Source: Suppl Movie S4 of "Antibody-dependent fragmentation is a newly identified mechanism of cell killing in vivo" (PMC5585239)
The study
The authors use spinning-disk confocal intravital microscopy of the liver in living, anaesthetised mice to ask what an antibody against the receptor CXCR3 (clone CXCR3-173) does to invariant natural killer T (iNKT) cells, which normally crawl inside the liver sinusoids, and what part Kupffer cells, the resident sinusoidal macrophages, play.

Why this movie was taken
It is a close view of the antibody-treated condition in a CXCR6-GFP mouse (BALB/c background). CXCR3-173 (200 µg in the methods) was given intravenously and imaging began immediately after injection. Bright green: GFP+ cells, at least 60-80% of them iNKT cells. Magenta: Kupffer cells (anti-F4/80). Blue: sinusoid lining (anti-PECAM-1). Dull green: hepatocytes. Single panel. Stated rate is 4 frames per minute for 30 min; the file has 108 frames, about 98 distinct, and no printed clock, so exact times are unsure. Scale bar 25 µm.

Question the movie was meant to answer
How do GFP+ cells behave in the sinusoids after the antibody, and does anything happen to them where they meet Kupffer cells?

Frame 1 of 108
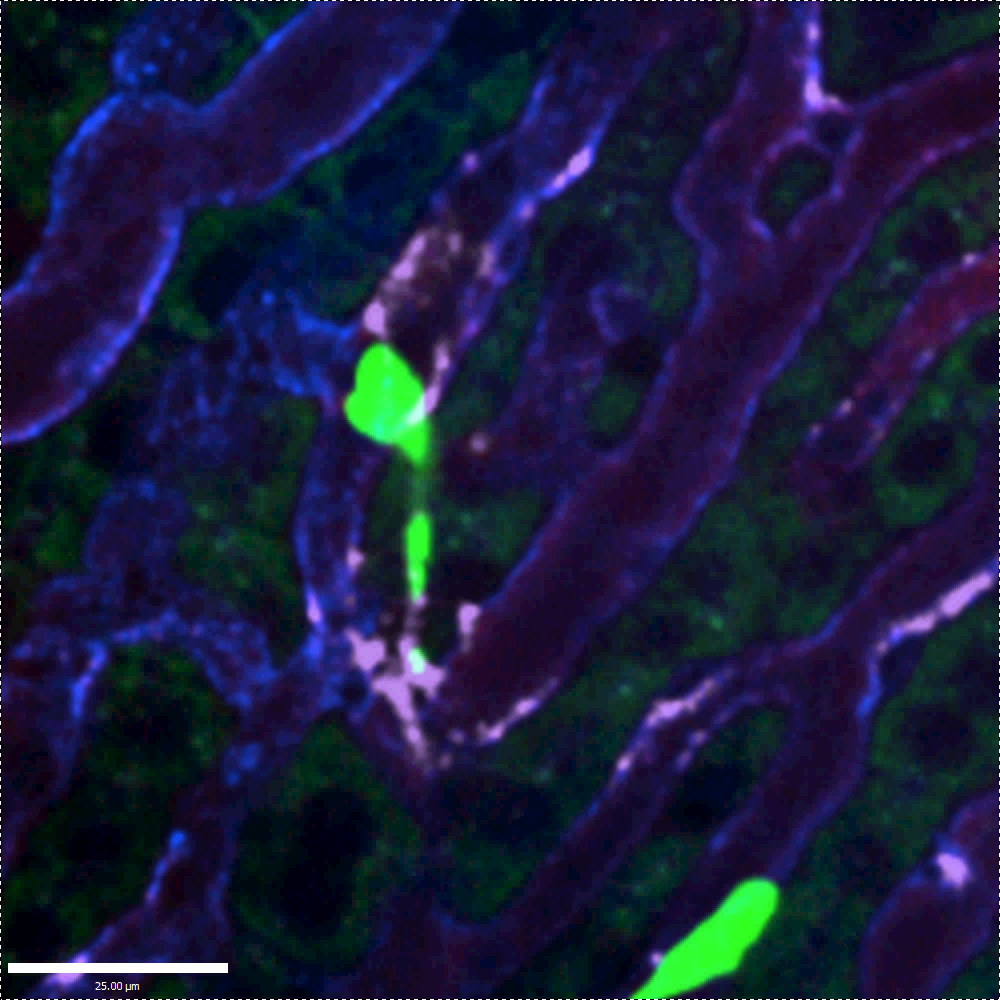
The liver sinusoid is a low-flow capillary in which immune cells patrol from inside the vessel. PECAM-1 outlines the endothelium between plates of dim, autofluorescent hepatocytes. F4/80 marks Kupffer cells, macrophages anchored in these channels that capture particles and antibody-coated cells from the blood. CXCR6-GFP marks the patrolling lymphocytes, mostly iNKT cells, which normally crawl along the sinusoid wall with or against flow. The experiment asks what happens when CXCR3-173 binds such cells: it could block or trigger their receptor, or its Fc portion could present them to Fc receptors on Kupffer cells.

At the start, two GFP+ cells show different states. The one near the lower edge is smooth and elongated along its sinusoid, a shape compatible with crawling. The central cell has a compact body, roughly 10 µm across, touching F4/80+ membrane, and a thin process drawn out about 15 µm toward a second, branched Kupffer cell. A small GFP spot overlaps that macrophage, so it may already hold a piece of the lymphocyte, although overlap in one optical plane cannot separate uptake from surface contact. The process could be a stretched uropod or a tether held by the macrophage. One frame cannot show whether the cell is moving or caught, nor that antibody caused this.

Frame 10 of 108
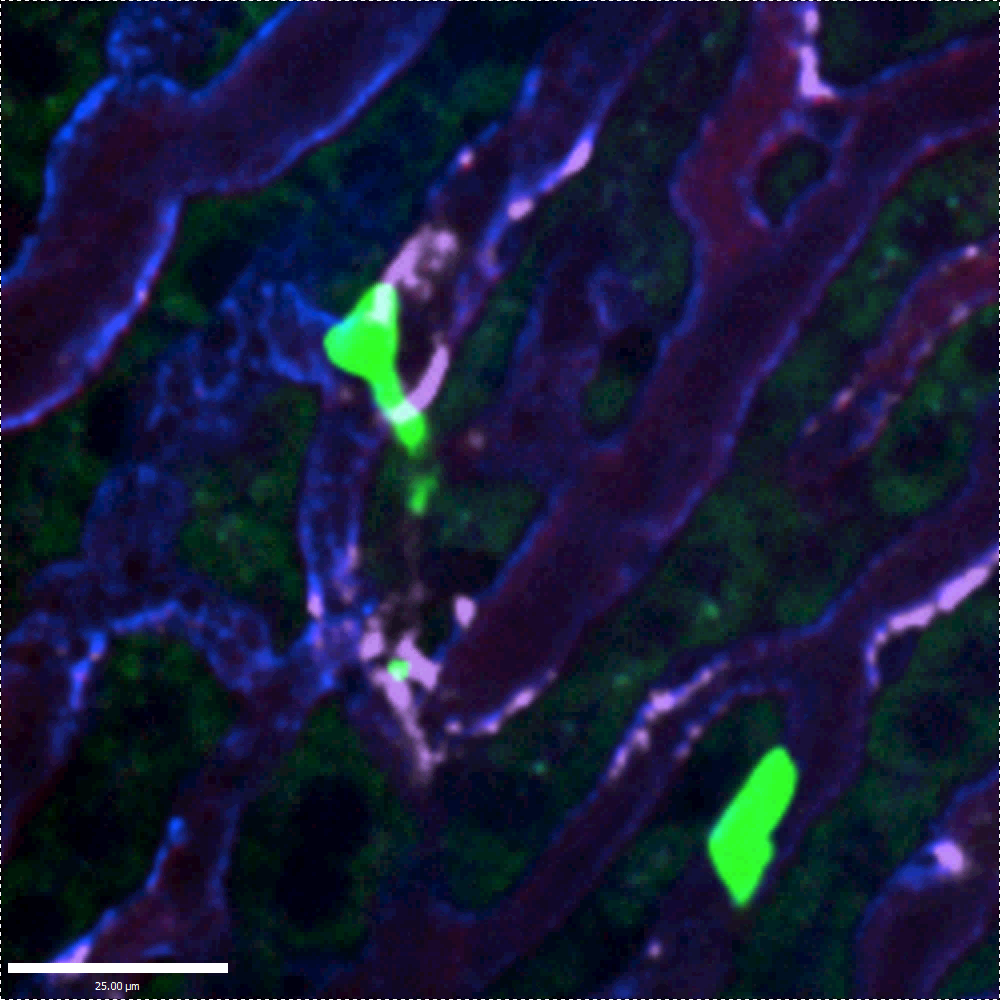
The lower GFP+ cell is actively crawling along its sinusoid, so antibody injection has not stopped every lymphocyte at this point. Its front splits into two lobes, the cell then settles into one elongated body, and its long tail is drawn in. Its leading tip advances about 15 µm, roughly 7 µm/min at the stated frame rate. This looks like amoeboid migration, probably with actin-driven protrusions competing at the front and myosin contraction pulling in the rear.

The central cell is starting to lose the end of its process. Its body moves only about 6 µm, pressing further against the upper Kupffer cell, whose curved F4/80+ arm overlaps its narrowed trailing part. The process is one continuous strand in the middle of the interval, with its far end drawn back about 10 µm from the lower macrophage; then a dim gap opens and leaves a separate GFP+ piece about 3 µm long beyond the neck. The GFP spot stays on the lower macrophage, which weakens the idea of a tether still holding the cell there and favours a fragment already retained, though its origin was not seen. Fc receptors could be gripping the process, but a thin link out of the focal plane would look the same, so tearing is likely rather than proven.

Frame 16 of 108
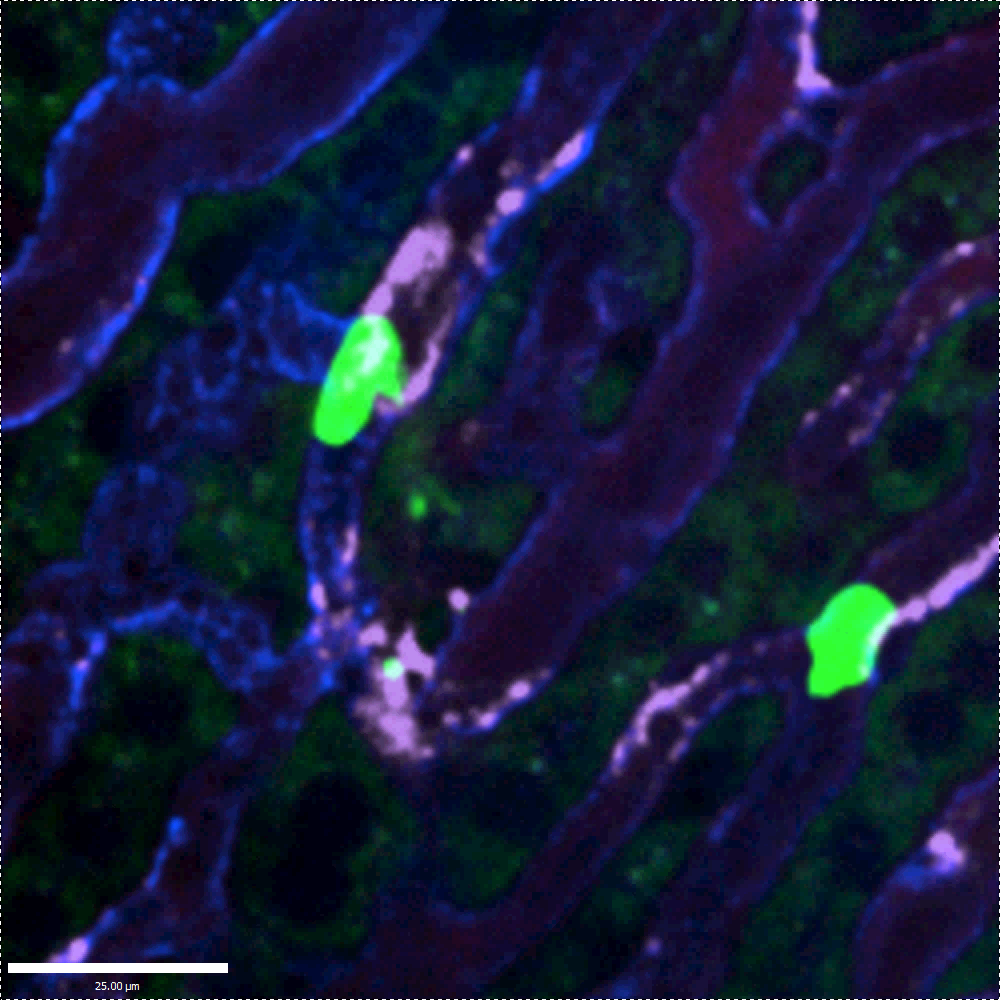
The lower GFP+ cell is still patrolling and has now met a Kupffer cell. It travels about 24 µm, roughly 16 µm/min at the stated frame rate and faster than before, changing from a long cell to a compact one as it reaches the sinusoid junction. There it presses against the end of an F4/80+ process, and overlapping signal now lines that edge. The cell was still advancing in the last step, so this is contact, not yet arrest. If antibody coats the cell, Fc receptors could bind it here, but an ordinary collision would look the same.

The central cell completes a first visible loss: its long process parts from it. The remaining neck thins and disappears, while the far piece stays almost exactly where it was and rounds into a speck about 2 µm across. The speck lies along a faint F4/80+ strand joining the two Kupffer cells, so a thin macrophage process may be holding it, although a link above or below the plane cannot be excluded. The cell meanwhile repolarises, bulging sideways and then swinging its body into the neighbouring sinusoid segment, while its upper part and a small spur stay against the F4/80+ arm. This suggests a motile cell held at one side, though crawling around the macrophage remains possible. The lower macrophage keeps its GFP spot.

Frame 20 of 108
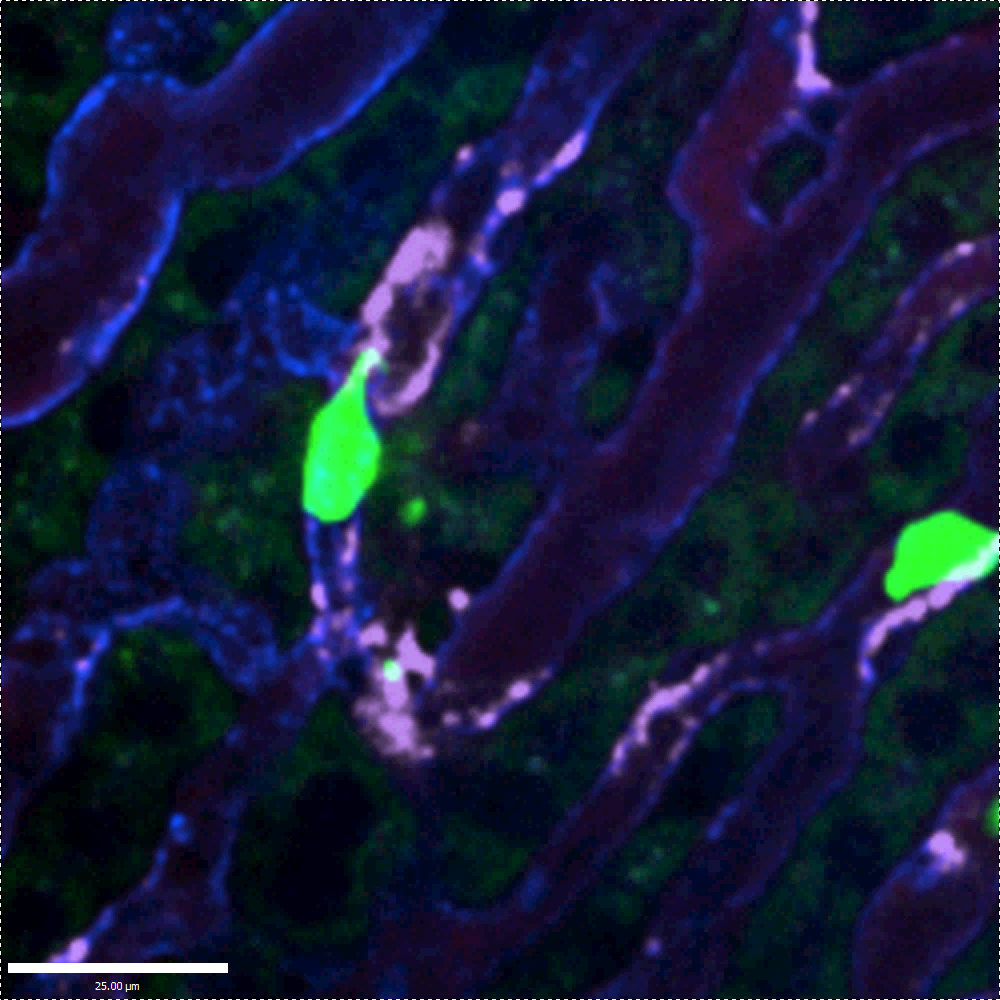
Touching a Kupffer cell does not stop the lower GFP+ lymphocyte, so this contact is not capture. The cell crawls on steadily, about 14 µm over these four steps (roughly 14 µm/min at the stated rate), and its zone of overlap slides along the F4/80+ process. F4/80 is not refreshed in these frames, so whether the process yields or stays put cannot be told. If antibody-Fc bonds form here, they are too few or too brief to resist the cell's traction; the macrophage may simply be part of the surface it crawls over.

The central cell is now leaving its macrophage front first. Its leading end moves about 9 µm down the adjoining sinusoid, its lateral spur disappears, and its rear follows only about 4 µm, narrowing to a neck that ends on the F4/80+ arm. That stretch strengthens the idea of a local attachment at the rear, perhaps Fc-mediated, although a slow-detaching uropod on ordinary adhesion molecules could look similar. The lower macrophage still holds its GFP spot, the speck left from the old process stays in place, and another GFP+ cell is just entering the field.

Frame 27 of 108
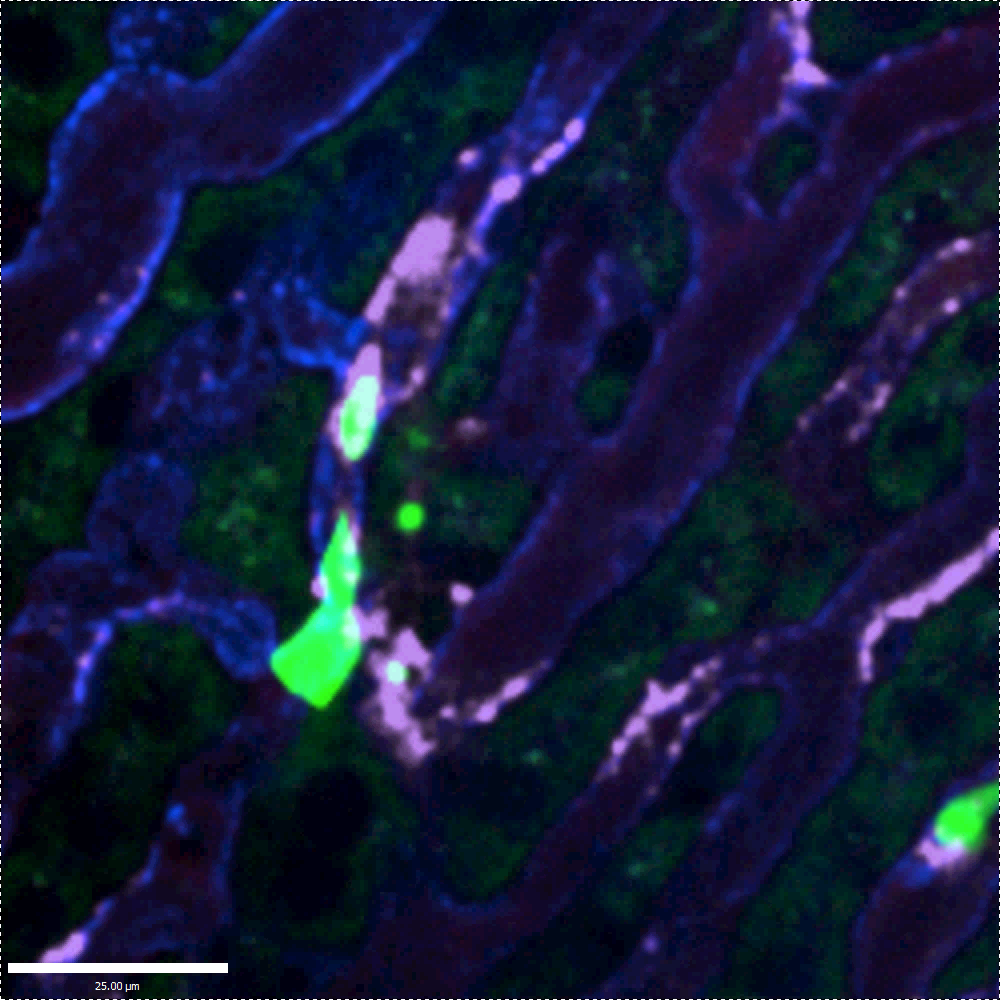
The central lymphocyte tears itself in two: its body crawls away while the upper Kupffer cell keeps a piece of its rear. The front advances about 21 µm, the neck thins, and the cell then separates, leaving a GFP+ fragment roughly 10 µm long on the F4/80+ arm. The gap widens to about 6 µm, which argues against a slowly releasing uropod, though a strand too thin or out of plane could still connect them. F4/80 signal increasingly overlaps and borders the fragment, as if the macrophage is wrapping it; this resembles trogocytosis. Fc receptors gripping antibody-coated membrane could provide the hold, but the movie does not identify the receptor.

The cell survives this loss as a motile body, broadening at the sinusoid junction as it slides past the lower Kupffer cell. That macrophage's GFP spot could have a similar origin. The fast lymphocyte has left the field, and the newcomer now touches another F4/80+ patch.

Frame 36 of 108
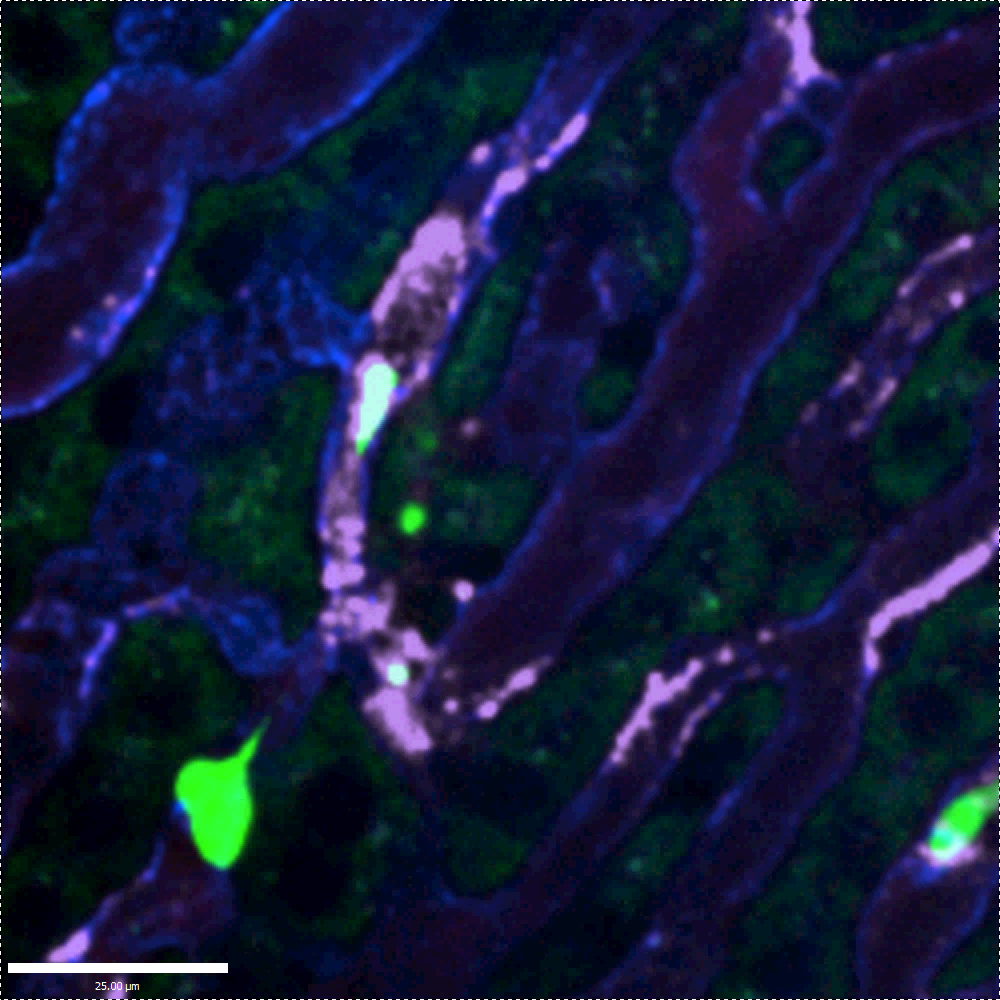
The separation holds: the lymphocyte crawls away while the upper Kupffer cell keeps the piece. Their gap widens to about 30 µm, making a residual strand unlikely. The fragment stays about 10 µm long but shifts roughly 3 µm toward the macrophage body, and F4/80 signal now overlaps nearly all of it. The macrophage is probably drawing it in and enclosing it, though membrane lying above or below would look similar, and the fragment's unchanged size gives no sign of digestion yet.

The lymphocyte remains polarised and advances about 22 µm, near 10 µm/min at the stated rate. Its tapered rear trails past the lower Kupffer cell, slips free without leaving a new visible piece, then shortens, as expected of a uropod retracted by myosin. Contact alone therefore does not strip the cell. F4/80+ processes now occupy the vacated sinusoid, perhaps extending or simply unmasked. The newcomer stays near its F4/80+ patch, with more overlap but no proven capture.

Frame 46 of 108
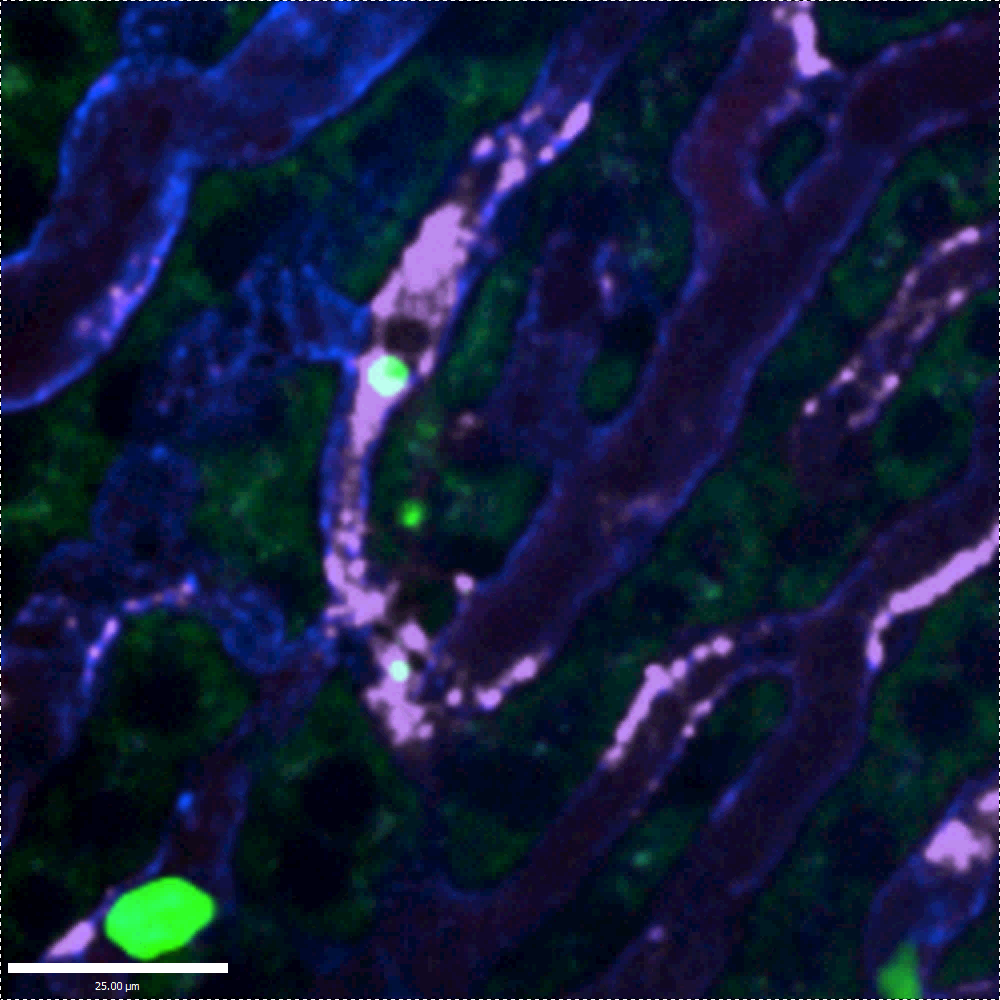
The upper Kupffer cell appears to be internalising the piece it kept. The GFP+ fragment changes from a wedge about 10 µm long into a sphere about 5 µm across and shifts another 3 µm or so toward the macrophage body, with F4/80 signal around and over most of it. A torn piece freed from tension would reseal and round up, and a phagosome would also make it round. Its volume could be little changed, so the smaller outline does not show digestion.

The donor lymphocyte first crawls at about 8 µm/min, then retracts its tail, becomes compact and slows sharply beside another F4/80+ patch. It may be pausing before repolarising or beginning a new attachment; no stripping is visible there.

The newcomer settles the earlier doubt about capture: it squeezes past its F4/80+ patch and crawls on, leaving no visible GFP. Kupffer contact therefore still has mixed outcomes, perhaps reflecting different antibody loads or adhesion strengths.

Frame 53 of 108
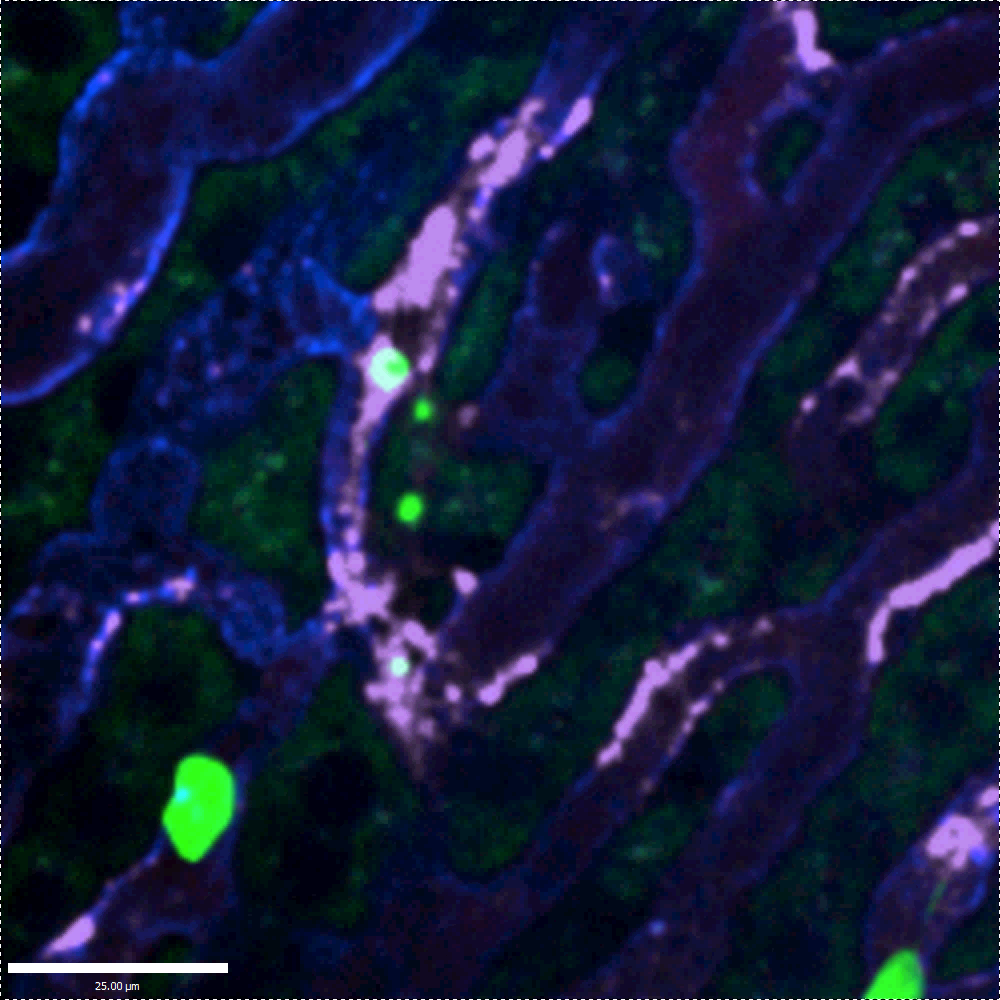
The donor lymphocyte was pausing to repolarise, and it now turns back toward the lower Kupffer cell it had passed. It first pivots slowly beside the F4/80+ patch, then lengthens and crawls away, shifting about 13 µm overall, or 7-8 µm/min at the stated rate. It leaves no visible GFP on the patch, so the slowdown was not the start of a second capture. Losing its rear fragment has abolished neither its motility nor its ability to rebuild a front and rear; actin and myosin probably reorganise during the pivot.

The upper Kupffer cell still holds the round GFP+ fragment, about 5 µm across, with F4/80 signal around it. This favours a stable phagosome, but unchanged size and brightness give no evidence of digestion. The lower macrophage also keeps its spot. Small GFP specks between them look brighter, perhaps membrane remnants moving into focus.

A GFP+ cell reappears at the lower edge, with a faint strand pointing toward an F4/80+ patch. It may be the newcomer returning, but the strand alone does not show tethering.

